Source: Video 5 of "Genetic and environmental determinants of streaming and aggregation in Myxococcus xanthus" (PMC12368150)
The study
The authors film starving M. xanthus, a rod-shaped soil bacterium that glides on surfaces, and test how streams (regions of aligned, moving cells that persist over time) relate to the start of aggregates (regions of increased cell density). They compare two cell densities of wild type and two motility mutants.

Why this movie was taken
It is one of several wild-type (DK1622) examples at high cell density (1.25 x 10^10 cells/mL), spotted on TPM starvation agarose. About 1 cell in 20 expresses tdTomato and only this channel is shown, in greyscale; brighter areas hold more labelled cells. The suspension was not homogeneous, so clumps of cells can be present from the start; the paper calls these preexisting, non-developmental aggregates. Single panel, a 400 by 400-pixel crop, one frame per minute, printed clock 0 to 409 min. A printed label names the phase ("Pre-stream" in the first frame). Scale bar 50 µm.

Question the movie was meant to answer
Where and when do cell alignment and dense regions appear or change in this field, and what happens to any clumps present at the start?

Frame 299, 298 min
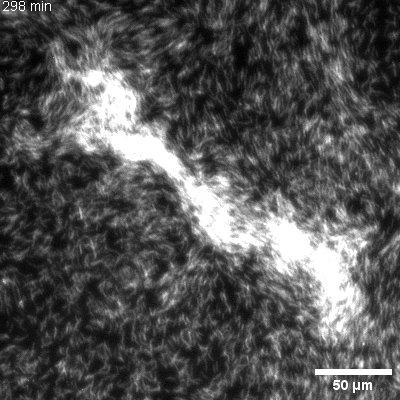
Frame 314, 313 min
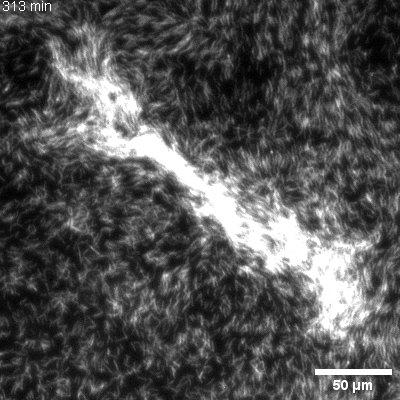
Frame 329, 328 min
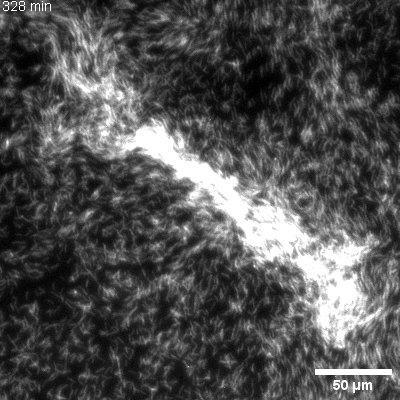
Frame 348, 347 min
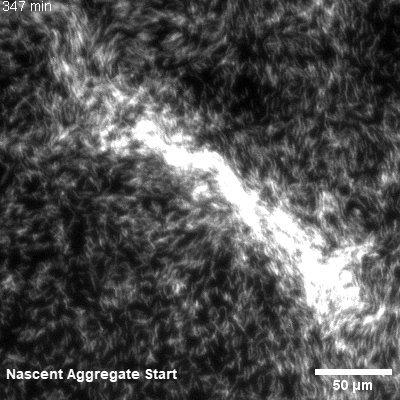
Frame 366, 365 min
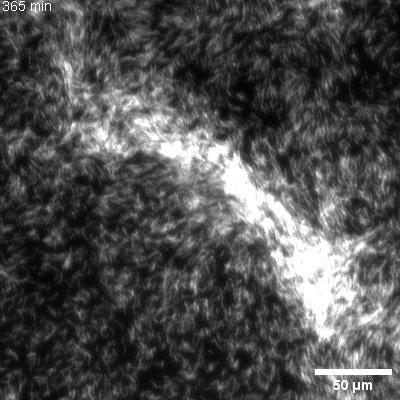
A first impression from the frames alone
A dense lane moves broadside onto former mat while the largest clump shifts the other way. The frames show the packed body bowing from a nearly straight diagonal (303-315 min) into an arc convex toward the upper mat (350-409 min). It ends on ground that held only ordinary mat at 298 min. My notes put this at about 0.4 um/min, with the largest clump's core shifting the opposite way, so stage drift does not explain it. M. xanthus rods glide along their long axis, so sideways motion of a lane whose rods point along it is not simple transport. Inference: cells may join the upper flank and leave the lower one (a travelling zone of high density), or the aligned band may bend like an active nematic filament. The background describes streams as persistent regions and does not predict steady broadside migration.

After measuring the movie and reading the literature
One packed bacterial lane shifts bodily sideways
In one film of starving soil bacteria, a packed lane whose rod-shaped cells lie along it moved sideways as a body by about 35 micrometres in under two hours, although these rods normally glide lengthwise.

First the limits. The whole-lane shift is seen once. None of four other wild-type movies repeats it: of two large, free elongated bodies in the five fields, this one shifted and M6's did not, and three cut by the frame edge did not. The driver is untested, and sparse single-cell tracking has not been done.

Myxococcus rods glide along their long axis, so a lane of parallel rods should not travel broadside. This one did. Four starting clumps fuse into a packed diagonal lane whose middle moves 36-38 µm to the upper right in 109 min, after hardly moving between 200 and 284 min. It passes from one bow, through straight at about 328-347 min, to the opposite bow. The far leading mat does not follow (19 of 36 tracks positive), so this is not drift. The claimed opposite shift of the largest clump is weak: its peak moves, but its centroid only 3-7 µm, mostly by spreading.

The first reader offered exchange of cells at the flanks, or bending as a body. The contents decide for this lane. Of 29 cell-sized spots tracked in the core, 27 moved with it, at 0.57 px/min against the ridge's 0.54-0.64; before onset, 8 of 15 did. Core texture moves 2.5-3.4 px per 6 min, while a synthetic bright envelope over still texture gives about zero and an advected texture returns its known value. Rods lie about 7-22 degrees from the lane, and texture motion across them exceeds motion along them in 9 of 10 time bins. So material is carried sideways. Against a pure version: the trailing flank lags, a dim trail is left, texture changes within 10 min, fast cells escape the tracker, and motion along rods is poorly resolved. Flank exchange may therefore contribute.

Weaker sideways creep rises from about 280-340 min in all five wild-type fields, but the A+S- mutant also shows some, so it is not specific. By 405 min the ridge crosses the approximate place of a round body at 700 min in Fig. 3I. The phase panel at 350-379 min, however, puts a dark core off the ridge, a mismatch I cannot resolve.

The paper prints the stages and calls the event rearrangement; its text, Table S3 and legends do not mention broadside motion. That aggregates and mounds can move bodily is known. What remains new is movement across the axis of the aligned rods. Repeating sparse (1:1000) tracking with phase imaging over such lanes would decide both generality and cause.

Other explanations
1. Cells join the upper flank and leave the lower (density zone passing over still cells): first reader's first option. Against: 27 of 29 core tracks co-move; travelling-envelope control near zero. For: a dim trail, trailing flank slower (0.34 against 0.57 px/min), and fast cells untracked. Tracking control for this rival had only 7 core and 11 flank tracks (median 0.01 and 0.11 px/min; 4 of 7 and 6 of 11 positive). As main cause about 0.10; as a minor part, likely.
2. Stage or crop drift: far leading mat 0.03 px/min, 19 of 36 tracks positive. <0.02.
3. Saturation or fading: the motion is seen after 350 min in unsaturated core (15 of 15). <0.03.
4. Straightening under line tension: fits the falling arc/chord to 328 min, but not the opposite bow (arc/chord 1.166 at 385). Partial.
5. Only the labelled fraction moved: not settled. The phase panel's dark core, read roughly from Fig. 3I, shifts the same general way between 350-379 and 700-729 min, but at 350-379 min it lies some 50 px off the fluorescent ridge, which speaks against a simple match. About 0.07.
6. Gliding along slightly tilted rods: tilt and along-rod speed are too small for most of the shift, with the aperture limit above.

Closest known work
Nearest: PMC11496945 (passages opened): early low-density development; layered mounds 'can move as a single structure' and droplets show persistent displacement. Same: dense groups move bodily. Different: low density, rounded forms; nothing found on a lane moving across its own rods.
PMC10654071 (passages opened): defines 'motile aggregates' (centroid above 3 µm/min) and filters them out. Moving aggregates are therefore known; this lane is about nine times slower than that cut-off, and rod direction is not compared in those passages.
PMC12368150 (source, opened): same movie, called rearrangement.
PMC11754464 (passages opened): velocity, traction and anisotropic friction at defects in M. xanthus layers; not steady lane translation.
PMC7363006 (passages opened): cell-tracking models of aggregation; no sideways transport in them.
Listings only: PMC6533293, PMC7749307, PMC3459850, PMC8468851.
Left as new: the rods lie along the lane while lane and contents move across them. Non-open papers, including Thutupalli 2015 and Copenhagen 2021, were not read.

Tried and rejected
1-min correlation: peak locked at zero; replaced by longer lags. Box phase correlation for drift: unstable. Core texture before 350 min: saturated. Flow arrows in the sparse lower-left mat: noise. M6 as a repeat: not supported. Sideways creep absent without pili: not supported. Tracking controls: advected core had only 2 tracks, trailing flank 1; the advected leading flank returned 0.59 px/min (13 of 14 positive; expected 0.55), so the tracker works there but is untested in a synthetic core. Synthetic texture correlations (0.13-0.20) were lower than real (0.3). 'Nearly non-progressing rods' from my first draft is withdrawn.

